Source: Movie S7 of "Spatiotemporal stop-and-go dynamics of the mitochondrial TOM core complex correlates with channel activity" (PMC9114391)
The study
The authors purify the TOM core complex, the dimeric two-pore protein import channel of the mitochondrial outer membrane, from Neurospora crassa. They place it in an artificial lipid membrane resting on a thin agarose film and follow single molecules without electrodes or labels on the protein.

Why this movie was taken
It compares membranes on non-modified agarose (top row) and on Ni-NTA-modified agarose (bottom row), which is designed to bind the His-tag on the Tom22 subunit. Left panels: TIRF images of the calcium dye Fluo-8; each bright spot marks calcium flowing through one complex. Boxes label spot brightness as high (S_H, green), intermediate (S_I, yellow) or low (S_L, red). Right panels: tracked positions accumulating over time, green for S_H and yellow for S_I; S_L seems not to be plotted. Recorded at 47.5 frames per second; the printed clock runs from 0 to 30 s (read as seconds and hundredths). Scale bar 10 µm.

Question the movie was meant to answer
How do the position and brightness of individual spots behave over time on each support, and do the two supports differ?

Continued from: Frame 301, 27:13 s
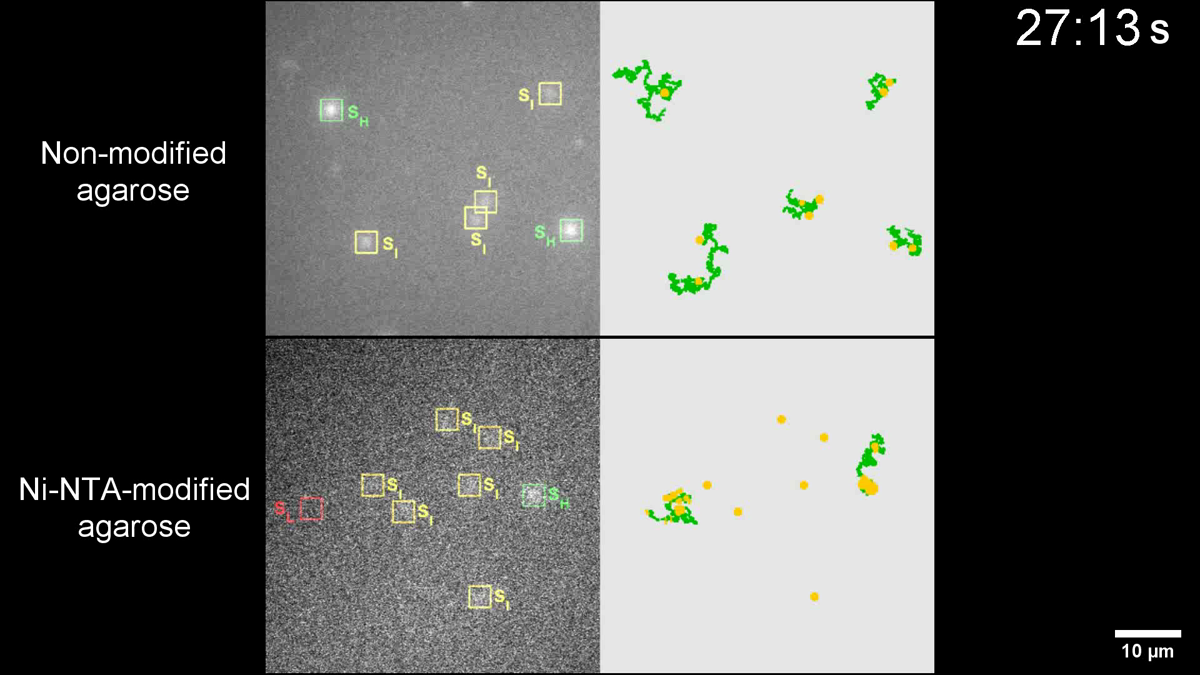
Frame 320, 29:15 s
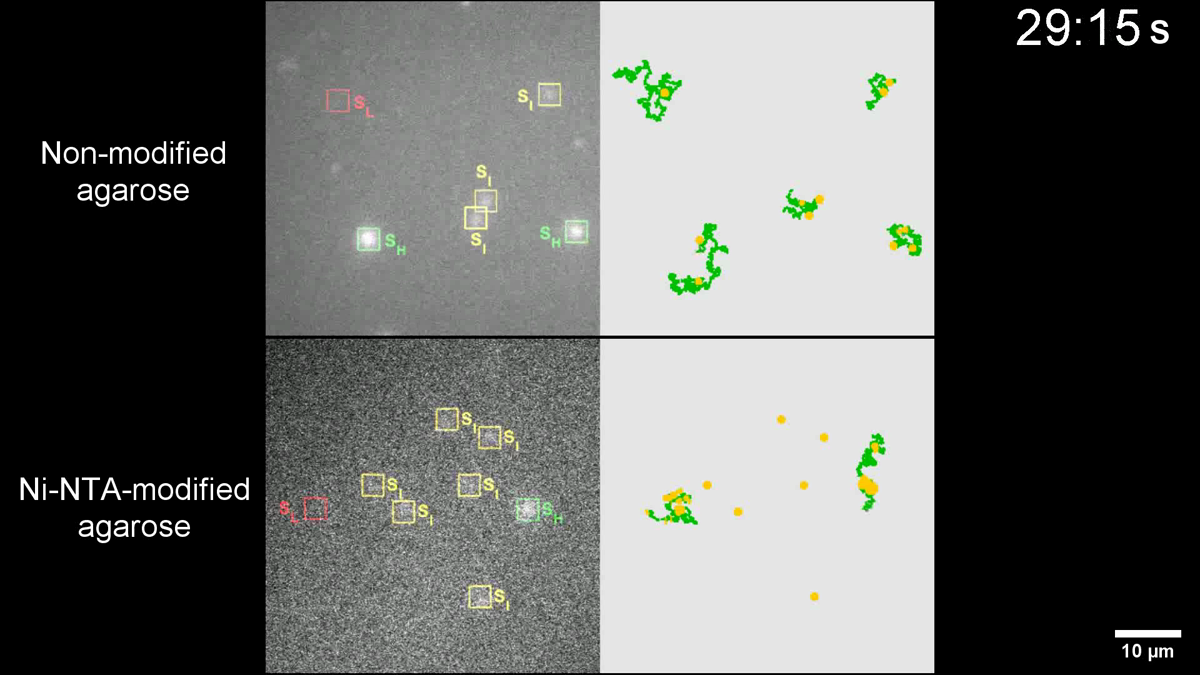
On Ni-NTA agarose, the loosely fixed complex, arrested for nearly 16 s until it began to drift after 24:40, is now clearly free. It stays bright in S_H, crosses within about 0.2 µm of its old hold site at 27:52 without recapture, and ends roughly 3.5 µm from it, farther than the slack tether I suggested would plausibly allow. An anchored complex falls to S_L from 27:52 to 28:24, with no plume left, then is S_I again at the same place. Its remaining pore probably shut for about 0.6 s while tethered. The other five are unchanged, and the eighth remains dark.

On plain agarose, a complex held since 20:10, for over 8 s, regains full conductance at 28:24, when it is already about 0.8 µm away, and is nearly 2 µm away a frame later, so release and reopening again cannot be ordered. Another stops within about 0.2 µm at 27:13 while bright, reads S_I from 27:20 to 27:33, and moves again once it has brightened at 27:45: a hold of about half a second. It dims once more at 28:30–28:37 without lasting capture. The third mobile complex falls to S_L at 29:15, probably shutting both pores. Three stay held.

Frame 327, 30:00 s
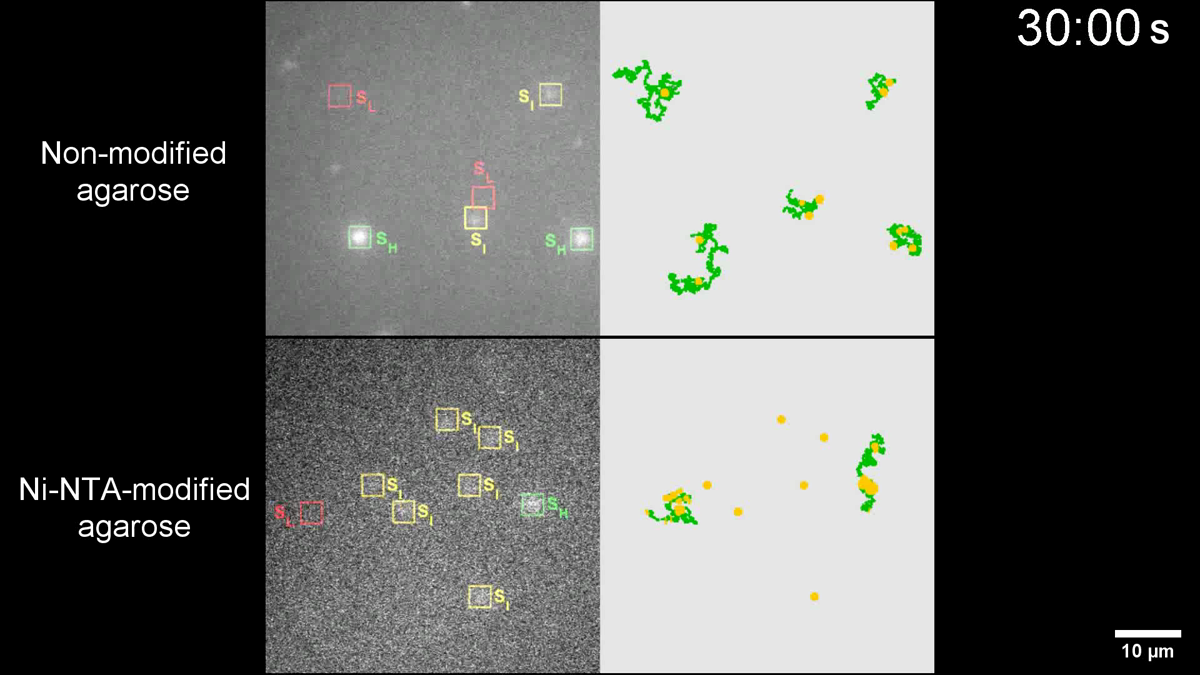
On plain agarose, full closure occurs in both mobile and held complexes. The complex dark at 29:15 regains its calcium plume by 29:28, roams nearly 2 µm in S_H, then drops to S_L between 29:53 and 30:00. Both pores probably reopened and shut again without lasting capture. In the held pair, one complex falls from S_I to S_L by 29:53 and is still dark at 30:00 at about the same place. Its last conducting pore probably closed while tethered; its neighbour stays in S_I. Two other S_H complexes keep diffusing.

On Ni-NTA agarose, the freed complex moves on in S_H and six stay anchored. The eighth's fate remains unknown; its lone S_I label has no clear plume.

Over 30 s, movement goes mostly with S_H and arrest with S_I on both supports. Plain agarose shows reversible capture, whereas Ni-NTA holds most complexes throughout, consistent with the Tom22 His-tag. Tethering thus probably favours closing one pore, but these few molecules do not establish which comes first.

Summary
The TOM core complex carries two Tom40 pores, and here each complex reports its own conductance as calcium passes through and lights Fluo-8. In the fluid bilayer, complexes in S_H (probably both pores open) mostly diffused, stepping about 0.5 µm per 0.1 s, while those in lasting S_I (probably one open) stayed fixed. On plain agarose, all four complexes that began mobile were captured and dimmed (first at 03:57, 05:26, 07:15 and 11:57). Six holds ended with restored conductance (08:13, 10:15, 14:37, 20:30, 23:29, 28:24), one after more than 14 s. The original S_I neighbour in the central pair stayed held throughout.

On Ni-NTA agarose, six of eight complexes stayed in place for 30 s, almost always in S_I. A seventh roamed, was arrested at 09:04 and began to leave after 24:40. The eighth was dark from 12:17, either closed or lost. Brief S_L episodes on both supports suggest that both pores can shut and reopen. Mobile complexes also dipped to S_I or S_L for single 0.1 s frames without stopping.

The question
The movie answers this partly. Position and brightness are clearly linked: S_H tracks spread while lasting S_I forms compact clusters, and individual complexes switch both properties together (03:57, 05:26, 08:13, 10:15). The link is not strict, because brief dips come without arrest and one complex stopped while bright. The supports also differ: plain agarose exchanges molecules between moving and held, whereas Ni-NTA agarose keeps six of eight fixed (compare 00:00, 16:58 and 30:00). The nickel bond to the Tom22 His-tag is the likely cause; in the paper's Movie S8, complexes on Ni-NTA agarose with imidazole, which competes for nickel, roam. With six and eight complexes, a noisier lower recording and one field each, the difference is illustrated rather than measured.

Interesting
1. Complexes stop on plain agarose, without nickel, and can be recaptured elsewhere (released at 10:15, held again at 11:38). Tom22's soluble domain may grip the gel. In simulations, restraining Tom22 favours a narrower Tom40 pore, and the narrowed pore passes about half the calcium (PMC12648644), so S_I could also be two constricted pores. Capture is well supported; the contact is a guess. Test: truncate Tom22's soluble domains, or vary the gap between gel and bilayer.

2. Stopping may come first. Several complexes sat within about 0.3 µm of their site while bright for 0.1 to 0.3 s before dimming (03:37–03:57, 05:13–05:26, 08:45–09:04), and one on Ni-NTA stayed put in S_H for about 1.3 s before going dark at 12:17. In releases, the pore reopened no later than the complex moved (14:37, 20:30, 23:29). Confidence is low to moderate, since diffusing molecules also linger. Test: label the protein with a separate dye and track it at higher speed, independently of calcium flow.

3. Full closure occurs with and without capture (15:54, mobile; 27:52–28:24, anchored), and one Ni-NTA complex steps S_H–S_I–S_L–S_I–S_H (06:50–07:28). The pores may gate partly independently. One anchored complex also brightens and fades without moving (05:26–06:37). Confidence is moderate for closure, low for independence. Test: analyse dwell times in many molecules, and compare dimers with one blocked Tom40 pore.

